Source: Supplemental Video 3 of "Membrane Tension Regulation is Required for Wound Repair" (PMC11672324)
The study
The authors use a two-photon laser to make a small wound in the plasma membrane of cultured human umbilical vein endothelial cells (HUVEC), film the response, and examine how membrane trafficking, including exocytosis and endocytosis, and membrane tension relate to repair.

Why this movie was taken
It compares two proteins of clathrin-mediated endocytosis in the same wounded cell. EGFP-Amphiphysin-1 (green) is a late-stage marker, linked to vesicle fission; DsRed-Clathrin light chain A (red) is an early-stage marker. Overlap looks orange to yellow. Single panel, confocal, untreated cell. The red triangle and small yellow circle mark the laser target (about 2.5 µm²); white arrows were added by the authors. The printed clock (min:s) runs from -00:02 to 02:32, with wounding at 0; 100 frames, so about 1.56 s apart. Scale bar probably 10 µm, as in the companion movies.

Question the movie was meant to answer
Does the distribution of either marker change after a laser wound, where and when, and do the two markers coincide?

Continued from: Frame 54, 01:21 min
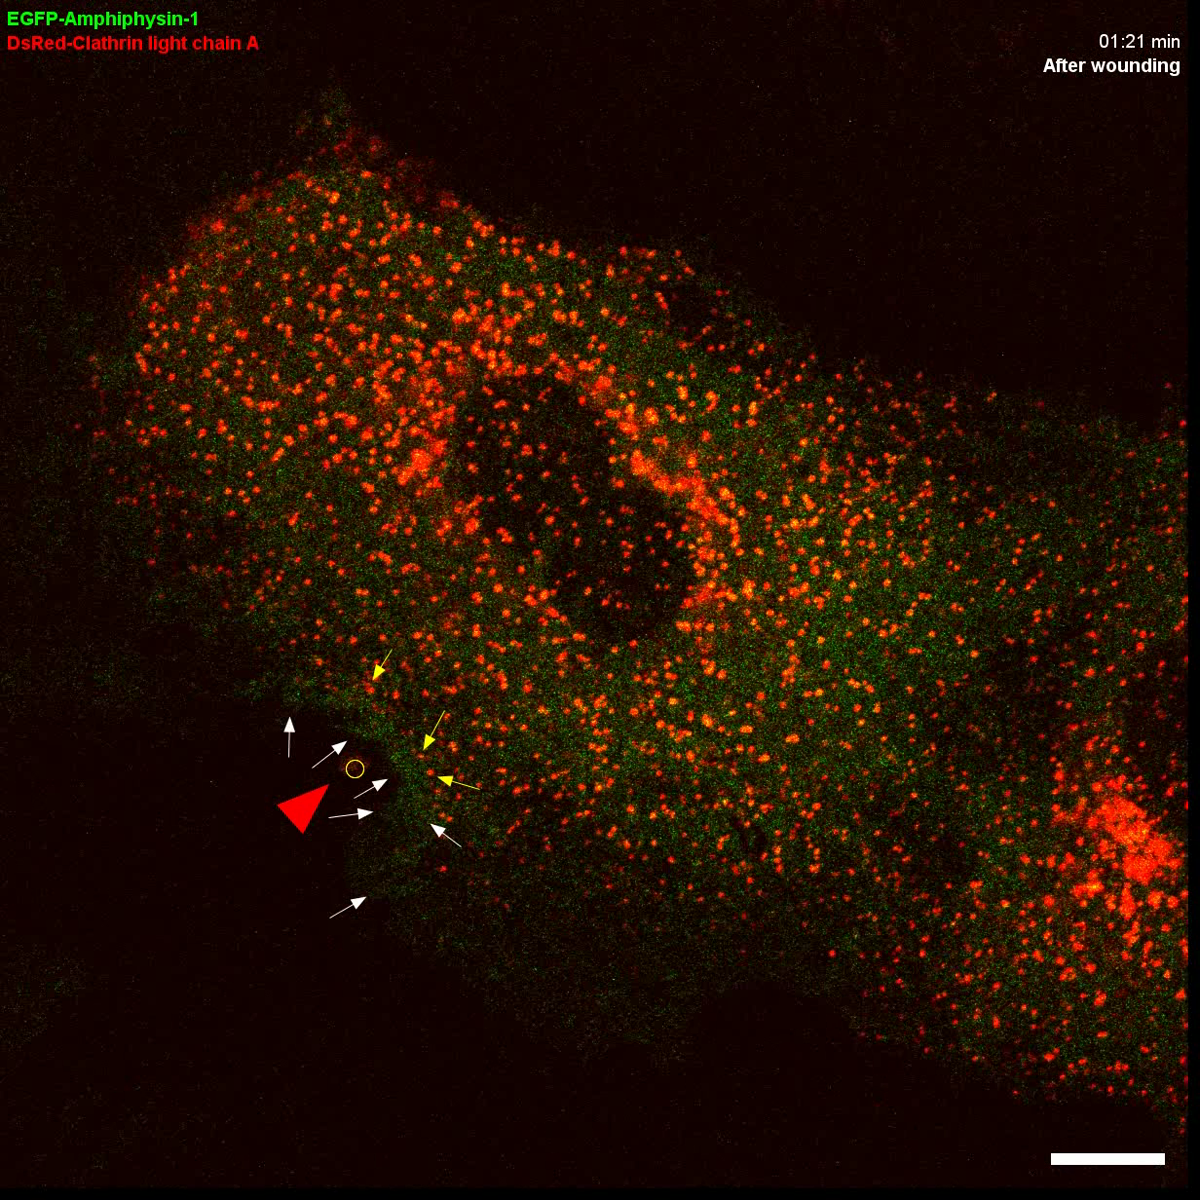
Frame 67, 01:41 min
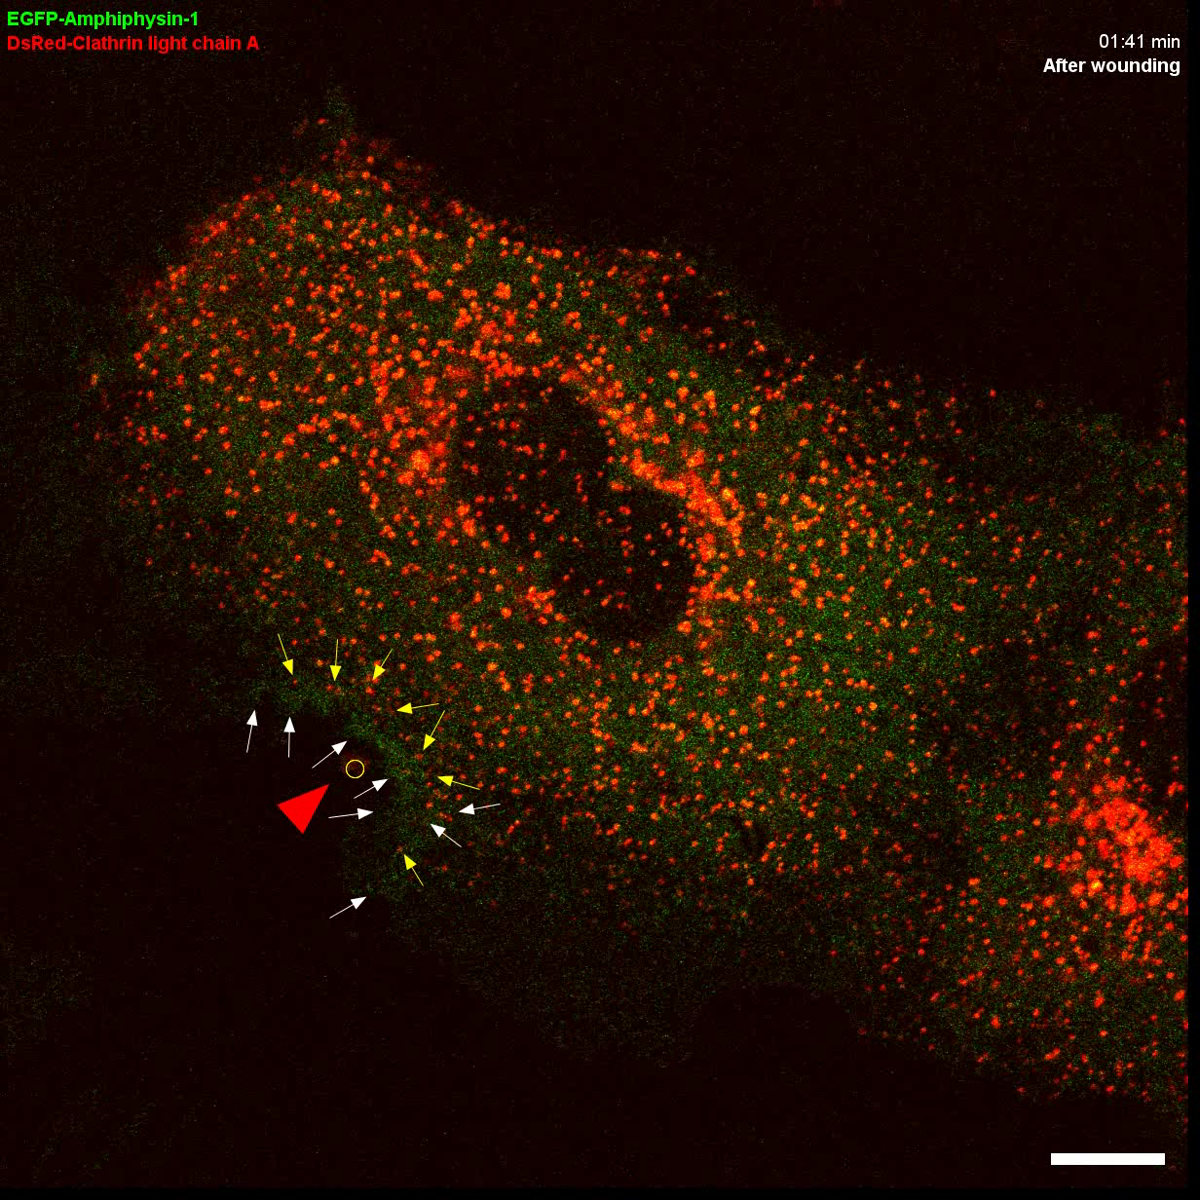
The wounded cell is extending its amphiphysin rim along the margin while the front moves more slowly into the notch. The band now reads clearly farther toward the cell's free end, up to about 15 µm from the target, and brightens modestly, while its front advances about 1 µm. If spreading slows while amphiphysin keeps accumulating, binding to membrane fits better than cytosol simply filling a new lamella. The lateral extension suggests that the signal holding amphiphysin, perhaps altered lipids, lowered tension or actin-driven folds, reaches well beyond the 2.5 µm² target. A thickening ruffle remains possible.

Clathrin still forms no band, but isolated new puncta arise with the rim. The spot near the free end, which emerged around 1:20, persists, and another appears by about 1:32 inside the thin forward-spreading sheet on the opposite flank, where no coat was visible before. Amphiphysin is brighter at both than in their immediate surroundings. These are probably fresh coated pits carrying both markers, as the added arrows indicate. They are few, and fresh spots appear throughout the cell, so a wound-specific increase in pit formation is not shown. The rim's continuous amphiphysin signal far exceeds what these spots could supply.

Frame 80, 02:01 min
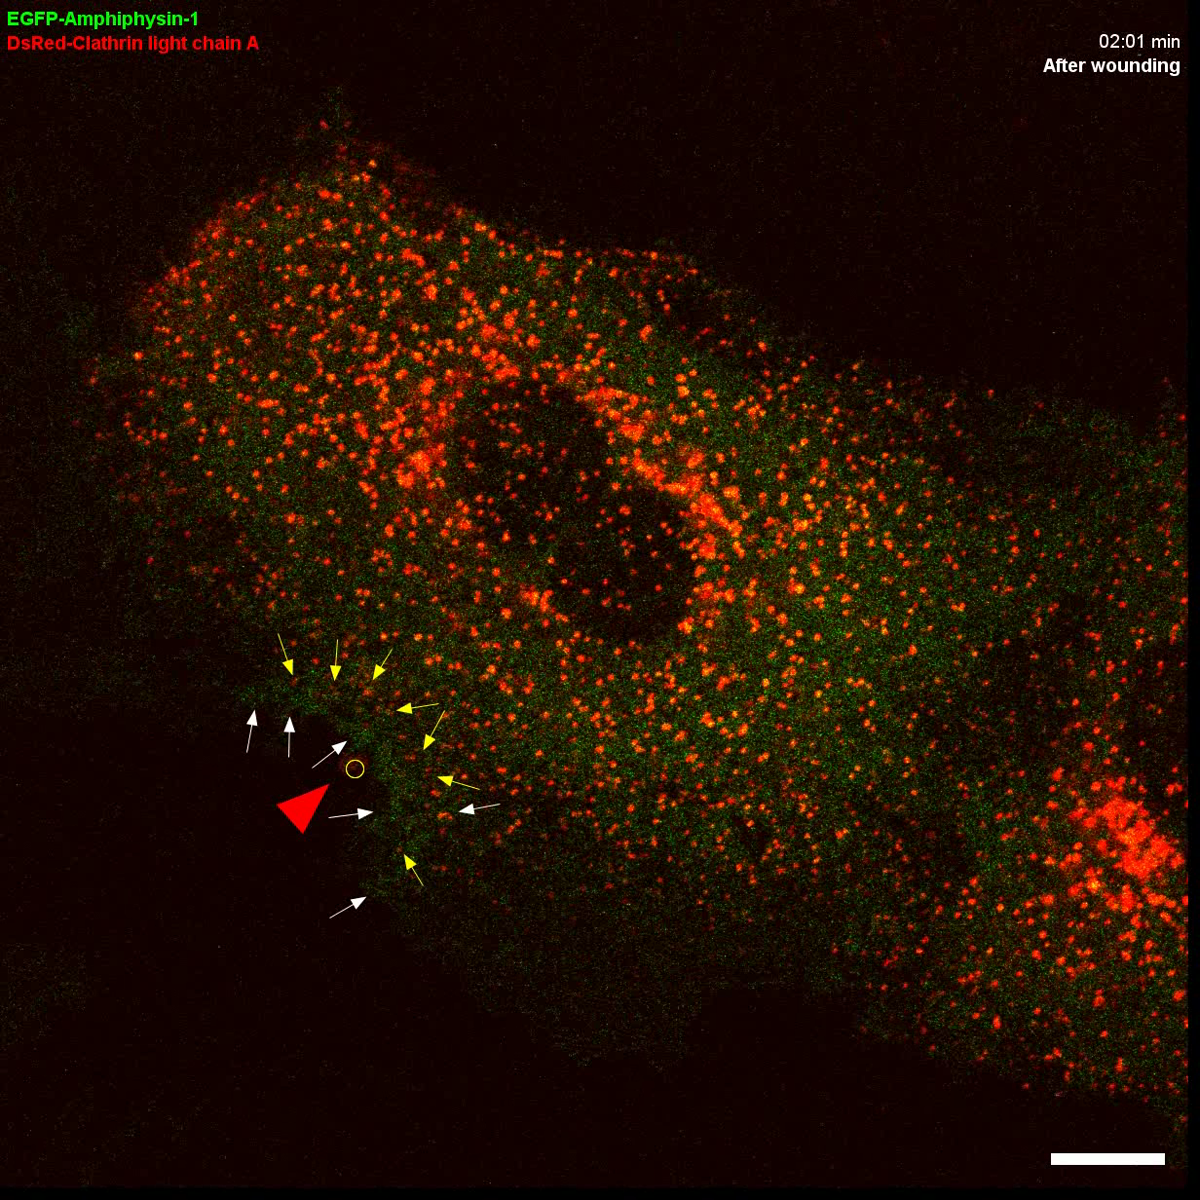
The wounded cell is now holding its amphiphysin rim at a rough plateau rather than building it further. The band still lines the damaged margin on both sides of the notch. It looks slightly broader, and toward the free end it stands out less from the cytoplasm behind it, while its front moves 1–1.5 µm toward the target. Binding and release of amphiphysin may be near balance, or the marginal fold may be flattening; a small focus shift could also soften the band. A gap of 1–2 µm² within the band, dark for amphiphysin, is now visible above the target, perhaps between folds of spreading membrane.

Signal has persisted here for roughly 80 seconds. In other cells, amphiphysin is rapidly discarded from a single pit after scission (PMC3062526), so this is probably a standing pool on remodelled membrane, or many unresolved short events, rather than one round of fission. No amphiphysin-bearing vesicles are seen leaving the rim.

Clathrin still does not fill the band. The two isolated spots that arose with the rim persist, and around 1:57 another brightens close to the target, inside the band, with amphiphysin clearly enriched on it. Individual coats can therefore assemble within the rim.

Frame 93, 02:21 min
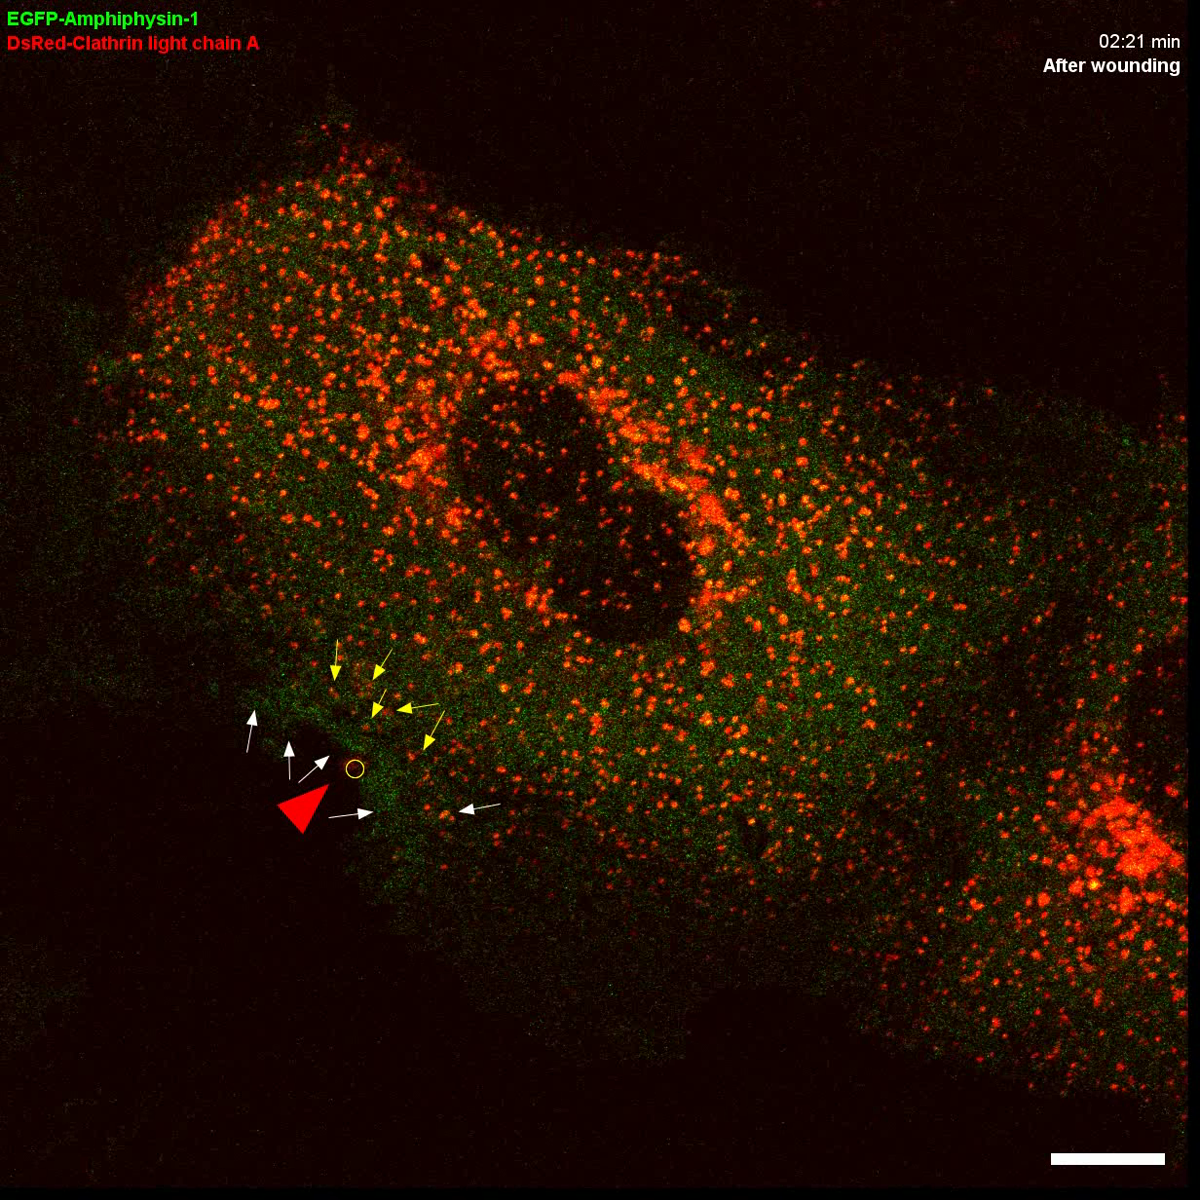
The wounded cell is still holding its amphiphysin pool at the damaged margin, but the rim is changing shape rather than growing evenly. On the side nearer the cell's free end, its front creeps 1–2 µm outward, where the authors move two arrows forward. A tongue of membrane pushes out farther along this stretch, so the dark area between it and the target becomes a bay. The bay stays open to the outside, which makes uneven spreading a better explanation than a fluid-filled vacuole. A separate gap of about 1 µm² within the band stays enclosed in this plane and could lie between folds. Along the flank farther from the nucleus, the outer arrows are gone, but the band keeps about the same brightness, so binding there is not clearly waning.

Clathrin still forms no matching band. The spot close to the target, now marked by an added arrow, persists with amphiphysin on it. The two earlier spots, one near the free end and one on the opposite flank, begin to fade toward the end of this interval, after roughly a minute. Such lifetimes fit coated pits assembling and then uncoating or leaving the plane, although no departing vesicle can be followed.

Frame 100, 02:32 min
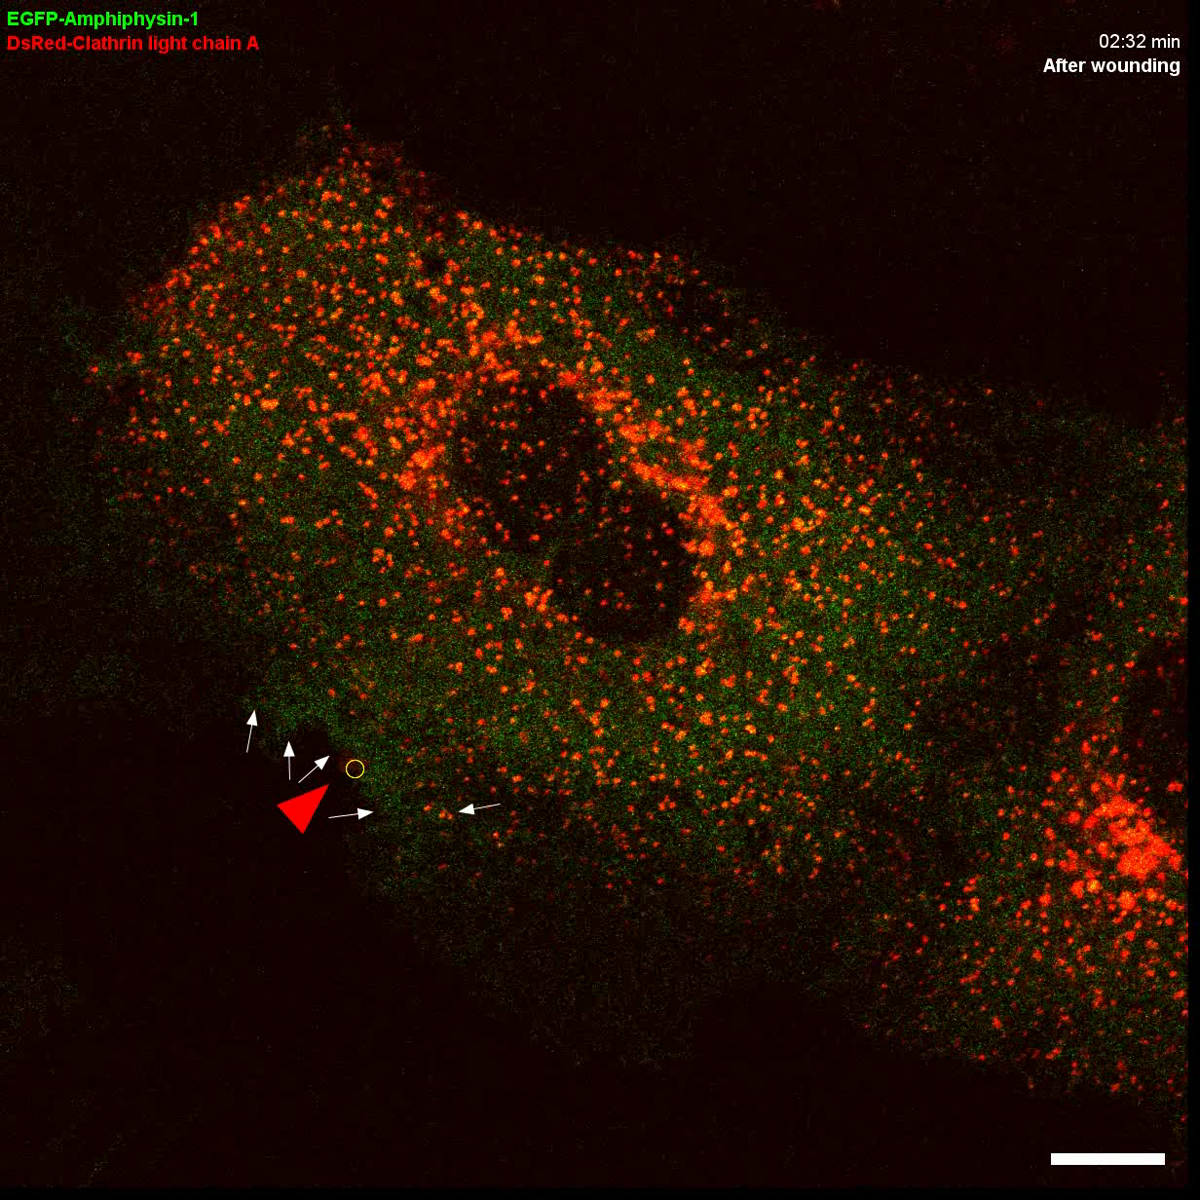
The wounded cell still holds amphiphysin at its damaged margin at two and a half minutes, with little sign that the pool is dispersing. The band just inside the edge stays nearly as bright as at 2:21 and remains visible around the bay, which persists beside the target. The small enclosed gap within the band closes. The front does not advance. Only on the flank farther from the nucleus does the band dim slightly, perhaps as folds flatten there.

Clathrin puncta turn over individually along the inner border. The spot that had brightened close to the target fades by about 2:28, roughly half a minute after it appeared, and the spots near the free end and on the opposite flank are largely gone. Others remain where the authors' arrows have been removed, and the total number near the wound does not fall. This staggered loss fits single coats finishing or leaving the plane better than a coordinated wave of fission.

Across the movie, amphiphysin accumulates from about 30–40 seconds on a margin that first retracts and then spreads back. Clathrin forms no matching band but contributes a few new puncta in and behind it, some carrying amphiphysin. Amphiphysin is therefore probably bound mostly to remodelled membrane, with a minority at ordinary pits. Whether it promotes resealing or follows it cannot be judged here.

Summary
Clathrin assembles coats on the plasma membrane and internal organelles. Amphiphysin waits largely in the cytosol and, in other cells, binds curved membrane late in pit maturation to help fission. Before wounding, this endothelial cell shows that division: clathrin forms hundreds of puncta and clusters beside the nucleus, while amphiphysin is mostly diffuse. The wound makes the thin margin retract for about 20 seconds, clearing roughly 50 µm² and carrying nearby clathrin puncta about 1 µm away from the target. Neither marker gathers there during this time.

The margin then spreads back, passing its original extent by about 1 minute, and amphiphysin accumulates along it: a faint fringe at 30–40 seconds becomes a continuous rim by 1:21, extends toward the free end by 1:41 and persists to 2:32. The displaced clathrin puncta do not return with the edge, so the margin probably advances as a new, coat-poor sheet. A few new clathrin puncta appear in and just behind the rim from about 1:05, some with amphiphysin on them. The delay suggests that amphiphysin responds to remodelled membrane rather than to calcium entry alone. In earlier work, HUVEC reseal within about 30 seconds (PMC10161044), so the rim probably forms after closure, but neither resealing nor fission is visible.

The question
This movie answers partly. Amphiphysin changes locally and late: it is not enriched at the margin at 0:26, rims it at 1:21 and still does at 2:32. Clathrin forms no band, but individual spots arise at the inner border (about 1:05 and 1:20), in the spreading sheet (1:32) and close to the target (1:57). The latter three last about half a minute to a minute, then fade. Amphiphysin is brighter at these spots than around them, and at two of them exceeds what is usual at clathrin spots before wounding, so bleed-through alone is unlikely. The markers therefore coincide at a few points within a mostly clathrin-free amphiphysin rim. The authors interpret the arrowed spots as fresh endocytic events. In this single cell, new clathrin spots are not clearly more frequent near the wound than elsewhere, and without a membrane or volume marker, binding cannot be fully separated from local thickness.

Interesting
1. Clathrin puncta 12–18 µm from the wound do not become fewer, but lose nearly half their brightness by 2:32, against about 10% or less in two comparison regions and about a quarter in a third. Coats may become smaller, or the adherent membrane may lift out of focus. Confidence is moderate that the dimming is local, low about its cause. TIRF with AP2 and a volume marker, with and without wounding, would separate these.

2. As the margin spreads back, its front advances 5 µm or more over coats that stay put. This suggests protrusion of new lamella rather than elastic return of the retracted cortex. Confidence is moderate. Labelling actin and a membrane marker, with Arp2/3 inhibition, would test whether protrusion drives both the advance and amphiphysin binding.

3. The cell's free end, far from the wound, draws in by about 1–2 µm between -0:02 and 2:32 in the clathrin signal. Wound-triggered contraction or a tension change could do this, as could ordinary motility or a focus change, because the amphiphysin haze does not consistently retreat. Confidence is low. Unwounded controls, z-stacks, myosin inhibition and a membrane tension sensor would separate these.

